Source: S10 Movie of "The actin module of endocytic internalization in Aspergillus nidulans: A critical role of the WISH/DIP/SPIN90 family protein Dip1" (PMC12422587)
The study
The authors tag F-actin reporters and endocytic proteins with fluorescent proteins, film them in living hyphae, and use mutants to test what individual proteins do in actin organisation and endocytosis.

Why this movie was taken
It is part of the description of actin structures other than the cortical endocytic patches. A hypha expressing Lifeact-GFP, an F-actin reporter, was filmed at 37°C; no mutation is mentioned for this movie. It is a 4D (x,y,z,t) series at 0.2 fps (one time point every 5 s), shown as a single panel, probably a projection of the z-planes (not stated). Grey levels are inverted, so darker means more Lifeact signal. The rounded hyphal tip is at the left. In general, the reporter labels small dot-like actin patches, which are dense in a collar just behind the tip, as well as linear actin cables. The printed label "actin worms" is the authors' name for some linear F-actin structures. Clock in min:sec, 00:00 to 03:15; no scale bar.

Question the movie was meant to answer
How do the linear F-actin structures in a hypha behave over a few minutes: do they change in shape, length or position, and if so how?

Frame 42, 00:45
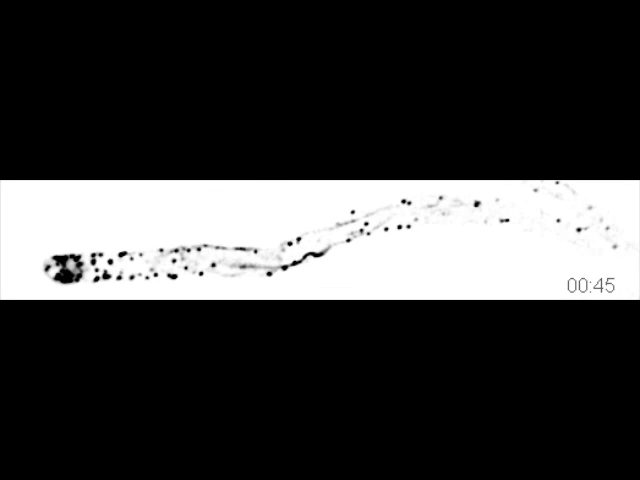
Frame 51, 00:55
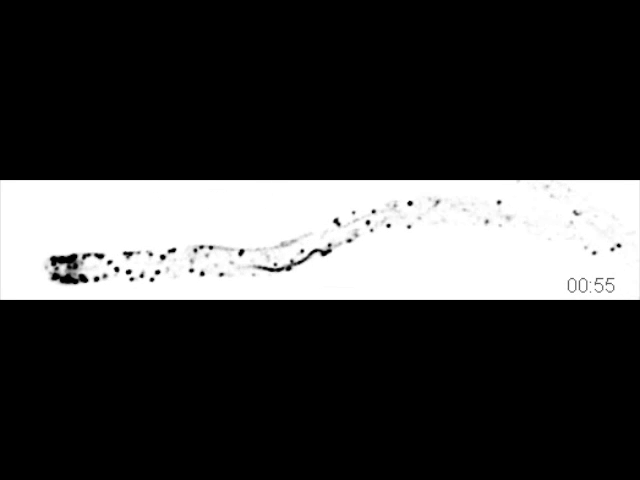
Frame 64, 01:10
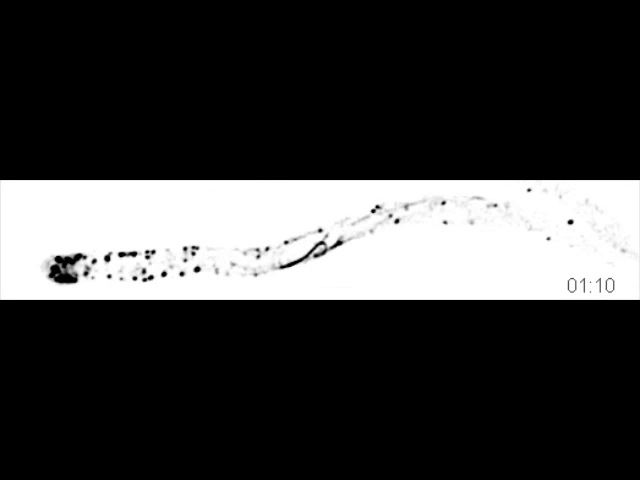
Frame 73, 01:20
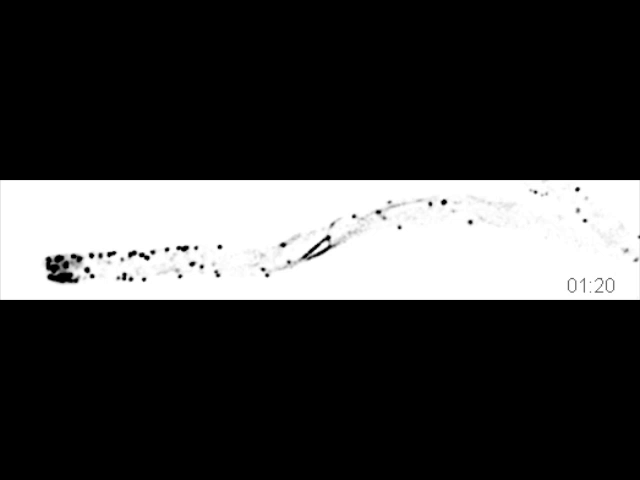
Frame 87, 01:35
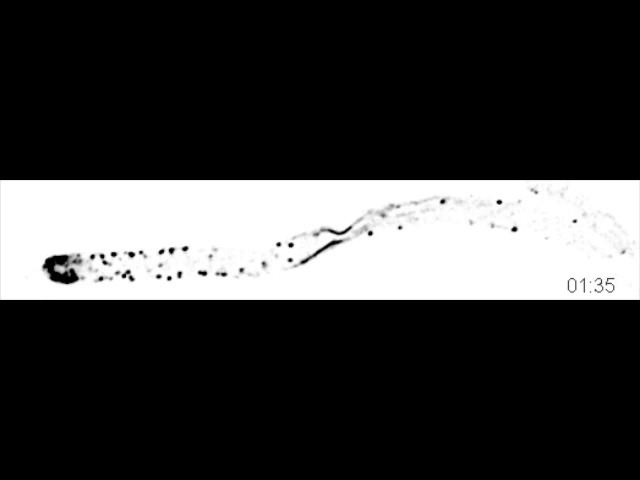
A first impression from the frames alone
The only clear tipward movement belongs to the limb that had been folded back, as expected if the motion follows filament polarity. Seen: after the loop of 01:05, the original rear limb keeps moving away from the tip. The returning limb extends tipward at 01:15–01:20, and its tipward end then reaches slightly closer to the tip until about 01:35. When the hairpin separates, the two limbs move apart. Inference: if the worm is a mainly parallel bundle driven by cortical motors or by polymerisation at one end, folding reverses the polarity of one limb, which should then travel the other way. The hairpin would be a natural polarity-reversal test within a single bundle. Alternatives are elastic unbending of the turn, new overlapping strands, or crosslinkers zipping the limbs together.

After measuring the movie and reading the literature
A folded actin worm briefly runs tipward
In one fungal hypha, one moving actin bundle folds into a hairpin and the end of its folded-back arm creeps toward the tip for about 35 seconds before retreating; the fold is real, but it does not show that filament polarity sets the direction of travel.

The test that would decide this, following marked material on each arm, cannot be run on this movie. What follows is one event in one hypha.

Actin worms are free bundles of F-actin that usually travel away from the hyphal tip. Here one worm meets the first bend, develops waves at its front at 45-55 s and curls into a hairpin. Neither repeated frames nor drift produces it.

The end of the folded-back arm advances toward the tip at about 0.6 px/s until 95 s, while the rear end moves basally at about 2.3 px/s. Between 60 and 80 s the returning arm gains 1.1 px/s and the rear arm loses 1.3 px/s. Over that interval this fits a bundle of roughly fixed length passing round a fold. Step by step it fits poorly: the gain is steady, the loss comes in jumps, and the ends were placed by hand.

The fold drifts basally at about 0.7 px/s, so geometry alone predicts a tipward end at about 0.6 px/s. A pushed, pulled or front-growing bundle would do the same, so the hairpin is no polarity test while the arms are joined. The polarity idea makes its own prediction after they part, near 80-85 s: the flipped arm should keep running tipward. It advances 10-15 s more, then its tipward end retreats basally at about 1.25 px/s. Retreat could be disassembly, and by then the arm has merged with an in-line strand seen from 70 s. This weakens the polarity reading without excluding it.

The claim of the only tipward movement is also doubtful. The second bundle's bold part jumps tipward between 150 and 155 s without a fold, possibly by brightening. In S11, one apparently unfolded worm runs a long way tipward, as the authors report. No hairpin with a returning arm was seen in 0 of 5 other movies, two of them sampled on one sheet only.

The paper describes worms, exceptional tipward travel and an unknown mechanism, and argues against treadmilling, but the text read does not mention this fold. Fig 4 covers worm movement without showing it; Fig 5 shows crossing worms and Fig 9E a two-filament worm, so neighbouring strands are a live confound.

Verdict: the fold and the temporary tipward advance are seen; the reversal was missed; 'only' is too strong; cause and polarity are untested. Photoconverted marks on both arms at 1 s or faster, with z-planes kept separate, would decide.

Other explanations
1. New strand or zipping, about 0.28: the lower arm is partly an in-line lower-edge strand growing or brightening tipward. For: strand present from 70 s and merging; advance to 95 s; steady gain unrelated in time to rear-arm loss. Against: a curved return is already present at 60-65 s. It probably contributes after 80 s even if the loop is a fold.
2. Polarity-directed motion (the reader's), about 0.12. For: steady tipward speed, continuing after the turn fades. Against: the end reverses at 95 s; its speed differs from the rear end (0.6 against 2.3 px/s); 1 apparently unfolded worm in S11 runs tipward. Its polarity is unknown and an end can retreat by disassembly, so this weakens the idea without refuting it.
3. Leading-end growth or treadmilling round the bend, about 0.07: fits 60-80 s as well as sliding; the paper argues against treadmilling from inferred polarity.
4. Elastic unbending, about 0.03: the loop narrows to a sharp fold by 80 s instead of opening.
Drift and repeated frames are excluded.

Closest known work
PMC12422587 (opened; source, nearest): same worms, mostly basal, one tipward fragment in S11, two-filament worm in Fig 9E. Left as new: one folding event with a returning arm and its measured advance and reversal.
PMC4860496 (opened, passages): A. nidulans tropomyosin/Lifeact cables elongating and shrinking at about 0.6 um/s, with photoconverted marks moving from the tip; has the marking test needed here, but on cables growing from the tip, with no folds in the passages read.
Abstract or opening only, not opened: PMC3545444 (myosin filaments fragment and compress membrane-bound actin in vitro); PMC3953408 (organelles turn on circular actin bundles in root hairs); PMC2605553 (model of retrograde flow of fission yeast cables). That gliding filaments follow their leading end round turns is established knowledge, not taken from a paper opened here.

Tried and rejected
Drift (no trend). Repeated frames: one frame per time point used. Half-hypha kymographs were too crowded to separate the arms, so a narrow line was used. Thresholds 100 and 130 lose the arm at 85 s. Summed grey level was not used as a mass test, because of clipping and patches, but its changes are reported. Seven literature searches returned no folded actin worm in a hypha; three allowed searches were not used. Correction to my first version: the second bundle advances in one 5 s step, not gradually, and the arm lengths balance only over the whole interval.

